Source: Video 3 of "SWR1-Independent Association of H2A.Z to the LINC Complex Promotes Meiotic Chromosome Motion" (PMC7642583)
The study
The authors study the histone variant H2A.Z in budding yeast (Saccharomyces cerevisiae) during meiotic prophase, and its relationship with the LINC complex, which spans the nuclear envelope and connects telomeres to the cytoskeleton.

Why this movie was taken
It follows one chromosome end in live prophase cells of four strains, side by side, left to right: wild type, ndj1 (lacks Ndj1, a meiosis-specific protein that anchors telomeres to the nuclear envelope), htz1 (lacks H2A.Z) and swr1 (lacks the SWR1 complex, which puts H2A.Z into chromatin). The bright dot (greyscale) is TEL4L-GFP: TetR-GFP bound to a tetO array near the left telomere of chromosome IV. The red line is the tracked path of the dot. Cells were imaged at 30°C, 6 h after meiotic entry was induced, as stacks of seven planes 0.6 µm apart, every 8 s; how the planes were combined is not stated. The clock shows min:s, 00:00 to 02:56. No scale bar is visible in the frames.

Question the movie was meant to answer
How does this telomere move over about 3 min in each strain, and do the strains differ?

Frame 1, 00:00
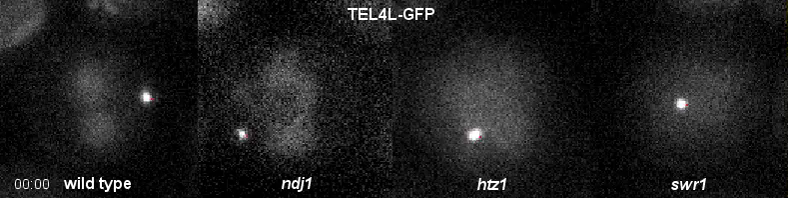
In each of these four meiotic cells, the left end of chromosome IV is visible as a single compact TetR-GFP focus. The sister chromatids, replicated before prophase, are not resolved as separate dots. One dot could mean that only one homolog carries the array or that tagged homologs lie together.

In budding yeast prophase, Ndj1 connects telomeres to the SUN protein Mps3 in the inner nuclear membrane. Mps3 works with outer-membrane partners, Mps2 and Csm4, which link it to the cytoplasmic motor Myo2 and so to actin cables (PMC7781623, PMC7536833). Force from this actin system then drags chromosome ends along the envelope, sometimes in rapid bursts, and the rest of the chromosome follows. This stirring is thought to help homologs meet and to remove unwanted entanglements.

The ndj1 cell tests what remains when this anchor is weakened. Comparing htz1 with swr1 asks whether motion needs H2A.Z itself or its SWR1-dependent placement in chromatin, since H2A.Z can bind Mps3 in other work.

At time zero the tracks have barely begun, so mobility is still unknown. The faint haze is probably unbound TetR-GFP plus autofluorescence; in wild type and ndj1 the focus lies beside its brightest part, so the haze does not simply outline the nucleus. With no envelope marker, the focus's position does not show that the telomere is anchored.

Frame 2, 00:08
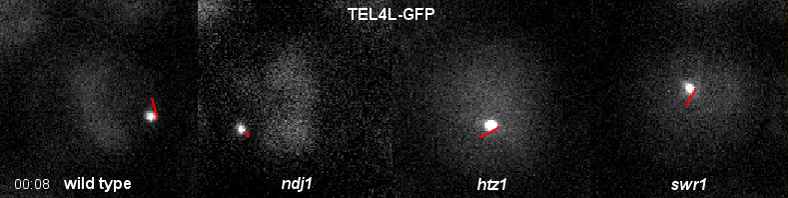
The telomere is already being displaced strongly in three of the four cells. In 8 s the wild-type, htz1 and swr1 foci each shift by roughly two of their own widths, while the ndj1 focus moves only about a quarter as far. If the panels share a scale, this fits a chromosome end that follows actin-driven force poorly without Ndj1. What remains in ndj1 is probably thermal chromatin motion or weak residual attachment. Pulling passed on from other chromosomes is less likely, since Ndj1 is missing from every telomere in that cell.

The htz1 and swr1 telomeres keep pace with wild type, so in these two cells H2A.Z and its deposition are not needed for a step this large. The haze around the htz1 and swr1 foci stays roughly in place, so whole-cell drift probably does not explain their shifts. In wild type the haze also changes shape, perhaps as nucleus or organelles deform.

One step gives only net displacement. It cannot separate a directed pull from a random excursion, or show typical strain behaviour.

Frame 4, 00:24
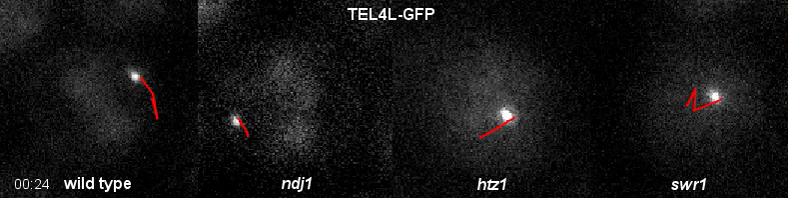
The wild-type and swr1 telomeres keep making large moves and change direction between frames. The wild-type end reverses, retraces its first step, then bends onto an arc. That curve would suit sliding along the nuclear envelope, though the envelope is unmarked. The swr1 end doubles back, then swings sideways in its longest step yet, more than two focus widths in 8 s. Such turns suggest changing pulls, perhaps as the telomere's link engages different actin cables or as neighbouring chromosomes tug back.

The htz1 telomere instead holds one heading while its steps shrink to about a third of the first, as if a pull were fading or the chromatin tether were tightening.

The ndj1 telomere makes one step of more than a focus width, exceeding htz1's in those 8 s, then partly returns. This weakens the earlier contrast based on a single step: losing Ndj1 does not freeze this end. Even so, its total path is still the shortest, less than half that of wild type, while swr1 matches wild type.

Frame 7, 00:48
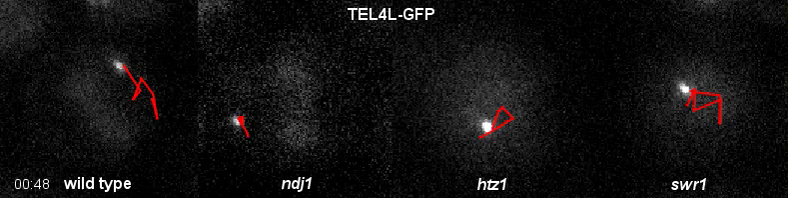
The wild-type and htz1 telomeres alternate small steps with bursts, as expected if actin-driven pulls are intermittent. Wild type turns back by about two focus widths, slows, then jumps more than two widths in 8 s, ending farthest from its start. This inward turn weakens the earlier reading of sliding along a curved envelope, although flattening a three-dimensional path could also produce it.

The htz1 end turns, nearly pauses, then a burst carries it back to within about one and a half widths of its origin. Its earlier slowing was therefore not lasting, and H2A.Z loss does not abolish rapid motion here. The swr1 end shows no pause: it shoots out, returns almost along the same line, then swings sideways, at least two widths each time. Recoil of a stretched nuclear envelope or chromosome, or a switch in actin pulling, could explain the reversal; in other work, such reversals accompany the nucleus relaxing after a telomere has pulled it outward (PMC8656277).

The ndj1 end only jiggles, by well under a width per step and with almost no net shift, covering about a quarter of wild type's path over this interval. That strengthens the case for poor force coupling without Ndj1, though residual chromatin motion persists.

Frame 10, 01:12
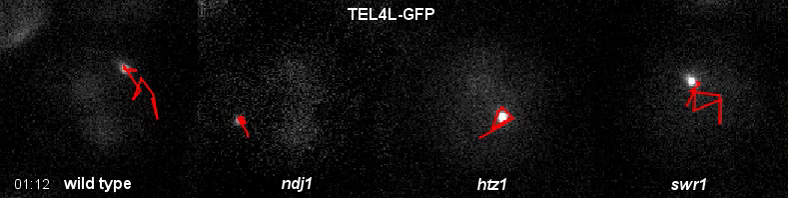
The telomeres in wild type, htz1 and swr1 pass through a quieter spell, each making only one step of a focus width or a little more. The wild-type end barely moves, jumps back, then returns about half that distance, while the htz1 and swr1 ends step first and then nearly stall. The swr1 end had seemed to move without pausing, but it now stays almost still for 16 s.

These steps are not synchronised, as expected if each telomere gains and loses actin-driven pulling intermittently. Between pulls, a telomere may be unlinked from moving cables, or held by opposing tugs from other chromosomes. Movement along the optical axis could also look like a pause.

The ndj1 end still only jiggles, by roughly half a width per step or less. During their stalls, htz1 and swr1 move about as little as this, so what separates ndj1 here is its missing bursts. Over this interval swr1's total path is only modestly longer than ndj1's, so short windows can mislead.

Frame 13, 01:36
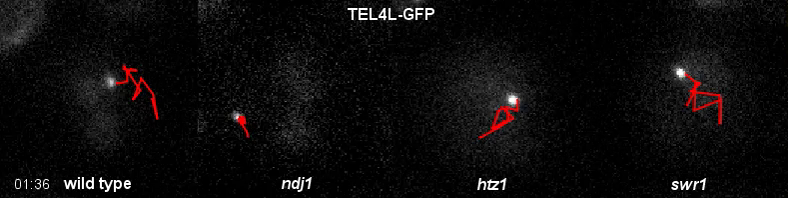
The three telomeres that still have Ndj1 leave their quiet spell, each on its own schedule, again as expected if every chromosome end catches and loses actin-driven pulls separately. The htz1 end resumes first, with two steps of more than a focus width at a sharp angle to each other and then a slightly shorter one, which carry it out of the small region it had been retracing and farthest yet from its start. The swr1 end wavers by about half a width, out and back, then jumps over one width into an area it had not visited before. The wild-type end speeds up gradually, reaching about one width in the last 8 s.

Over this interval the htz1 path is about one and a half times wild type's, although wild type has still travelled farther in all. The earlier slow phases of htz1 therefore look more like chance pauses than a steady defect from losing H2A.Z.

The ndj1 end makes one shift of less than a width, then almost stalls, covering less than half of wild type's path. It still lacks bursts, probably because little force reaches it.

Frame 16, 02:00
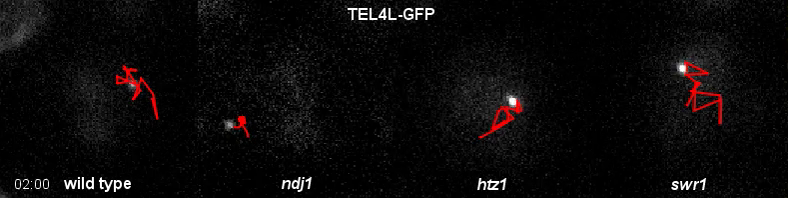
The swr1 telomere now makes the clearest burst. It crosses about two focus widths, moves back slightly farther in the next 8 s along a different line, then settles near where it began. Its focus dims at the far end, where the track partly covers it, then brightens again, probably because it moved during the stack or shifted along the optical axis. A brief actin-driven pull followed by recoil could explain the reversal, but the return is longer and runs at an angle to the outward move, so a second pull is at least as likely. SWR1 loss does not prevent this motion.

The wild-type telomere creeps, almost stalls, then jumps over two widths back across its earlier path. The htz1 end makes one step of about a width and loops back more slowly.

The ndj1 telomere leaves its tight cluster in two modest steps, totalling a little over one width. Its net shift exceeds that of htz1 and swr1, but its path is still shortest, about a quarter of swr1's. Slow chromatin drift or weak residual force could explain this. What Ndj1 loss removes here is chiefly the rapid back-and-forth, not all displacement.

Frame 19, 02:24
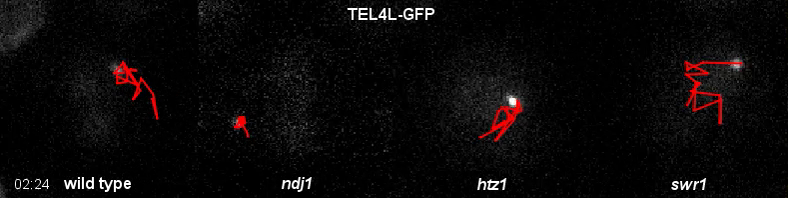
The htz1 and swr1 telomeres now make the longest jumps in any of the four tracks, so long-range pulling clearly survives without H2A.Z or its deposition in these cells. The htz1 end shoots about four focus widths in 8 s, then returns in two progressively shorter steps to almost exactly where it began. A fast outward move and decelerating return suit an actin-driven pull that lets go, after which the stretched chromosome or the drawn-out nuclear envelope recoils, as described in other work (PMC8656277); a weaker opposing pull could look the same. The swr1 end stalls, moves about one and a half widths, then leaps roughly four more in nearly the same direction, as if a pull had engaged and strengthened.

The wild-type end jumps nearly three widths, its longest step so far, then slows and turns back.

The ndj1 end slips back into its old cluster in small, shrinking steps, covering about a seventh of htz1's path, though its focus is partly covered by its track. This argues against steady drift in the last interval and suits confined chromatin wandering with little external force.

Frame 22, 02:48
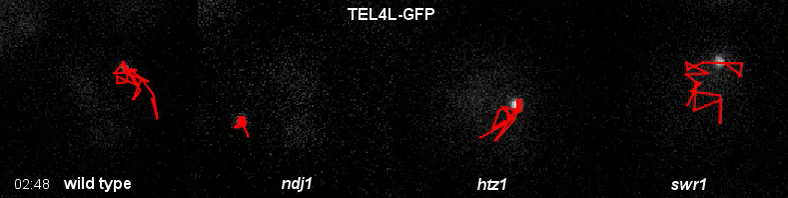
The swr1 telomere stays out near the far end of its long jump instead of recoiling at once. It shifts sideways by about one focus width, pauses for 8 s, then moves about two widths, partway back. That delay suggests it was held, perhaps by a cable still engaged or by balanced tugs, before a return by recoil or a new pull. Its focus looks slightly elongated during the pause, but its track covers one side, so the shape is not good evidence for stretching or for separation of the tagged copies.

The wild-type end again makes the fastest move, more than two widths in 8 s, then slows and appears to head back into its earlier cluster, though the dim focus is partly hidden under the track.

The htz1 end, after its record jump, now shifts by about half a width or less per step. This probably reflects a pause between pulls rather than lost anchoring, since htz1 has burst repeatedly from such stalls. The ndj1 focus has become faint and is almost covered by its own track, which does not extend beyond the old cluster. That shows no new excursion there, but its small steps can no longer be read.

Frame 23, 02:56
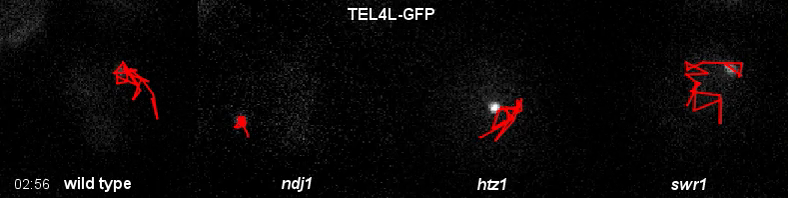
The htz1 telomere breaks out of its stall, moving a little over two focus widths in 8 s. This supports the earlier reading that it was pausing between pulls and had not lost its anchor, and it shows again that fast motion survives without H2A.Z in this cell.

The swr1 end turns back toward the far side of its long excursion, by roughly one and a half widths, its focus dim and mostly crossed by its track. Passive recoil alone does not easily explain this renewed outward move, so a fresh pull or competing tugs seem more likely. The wild-type focus is only glimpsed through gaps in its track and may have shifted by about a width. The ndj1 focus is hidden, so its last step is unreadable, although its track has not spread.

Over the whole movie, the wild-type, htz1 and swr1 telomeres alternate stalls with long bursts, while the ndj1 end stays mostly confined. In these cells, Ndj1 appears to matter for rapid movement far more than H2A.Z or SWR1, probably by coupling telomeres to cytoskeletal force. One telomere per strain cannot exclude subtler differences in speed or burst frequency.

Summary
In meiotic prophase, budding yeast telomeres attach to the nuclear envelope through Ndj1 and the SUN protein Mps3. In other work, the LINC complex and the motor Myo2 connect them to actin cables, which drag chromosome ends about (PMC7781623). Here the TEL4L focus reports one end per strain.

The wild-type, htz1 and swr1 telomeres moved in fits. They took large steps from the first 8 s, turned often by 00:24, went through a quieter spell up to 01:12, and then burst again. The longest jumps came between 02:00 and 02:24: the htz1 end shot out about four focus widths and returned, and the swr1 end leapt about four and stayed out. After a stall, htz1 jumped again by 02:56.

The ndj1 telomere made one step of more than a width before 00:24, then stayed in a small cluster apart from a slow excursion around 02:00. By 02:24 its path was only about a third as long as each of the others. Pulling probably reached it weakly, leaving mainly confined chromatin motion.

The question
The movie answers the question partly. The wild-type, htz1 and swr1 telomeres all alternate stalls with rapid bursts and cover wide paths, whereas the ndj1 telomere stays mostly confined. The tracks at 01:36 and 02:24 show this best; at 00:24 the ndj1 contrast is still modest. Up to 02:24 the typical 8 s step was about one focus width in wild type and htz1, rather more in swr1, and about half a width in ndj1. In the companion Zip1-GFP movie, too, the tracked ndj1 chromosome end stays confined.

In these cells, then, fast motion depends on Ndj1 and survives without H2A.Z or SWR1. One telomere per strain cannot show whether htz1 or swr1 differs subtly from wild type in speed, burst frequency or range. Flattening would hide axial motion, there is no scale bar, and the late wild-type and ndj1 foci are faint and largely covered by their tracks.

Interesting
First, some bursts reverse almost along their own line, as in swr1 by 00:48, or return to where they began, as in htz1 by 02:24. The chromosome, or a region of nuclear envelope drawn out with it, may recoil when a pull lets go, as reported in other work (PMC8656277), though opposing pulls could do the same. My confidence is moderate to low. Faster three-dimensional imaging with labelled envelope and actin cables, plus acute latrunculin, would test it.

Second, the swr1 end stays out after its leap at 02:24, pauses, and moves partly back by 02:48 before turning outward again. It may be held under load or tugged by competing pulls; its shape cannot decide, because the track covers part of the focus. My confidence is low. Rapid stacks with a second label, such as Mps3, could help.

Third, the ndj1 end still jiggles and shifts slowly, mostly within one small region. This could be thermal motion or residual attachment; in other work, ndj1 telomeres stay near the envelope without the LINC complex and move much like those of premeiotic cells (PMC8656277). Force passed through neighbouring chromosomes is less likely, since all their ends lack Ndj1 too. I am confident of the confinement in this cell, not its cause. Comparing ndj1, csm4 and the double mutant, with and without latrunculin, would separate these.

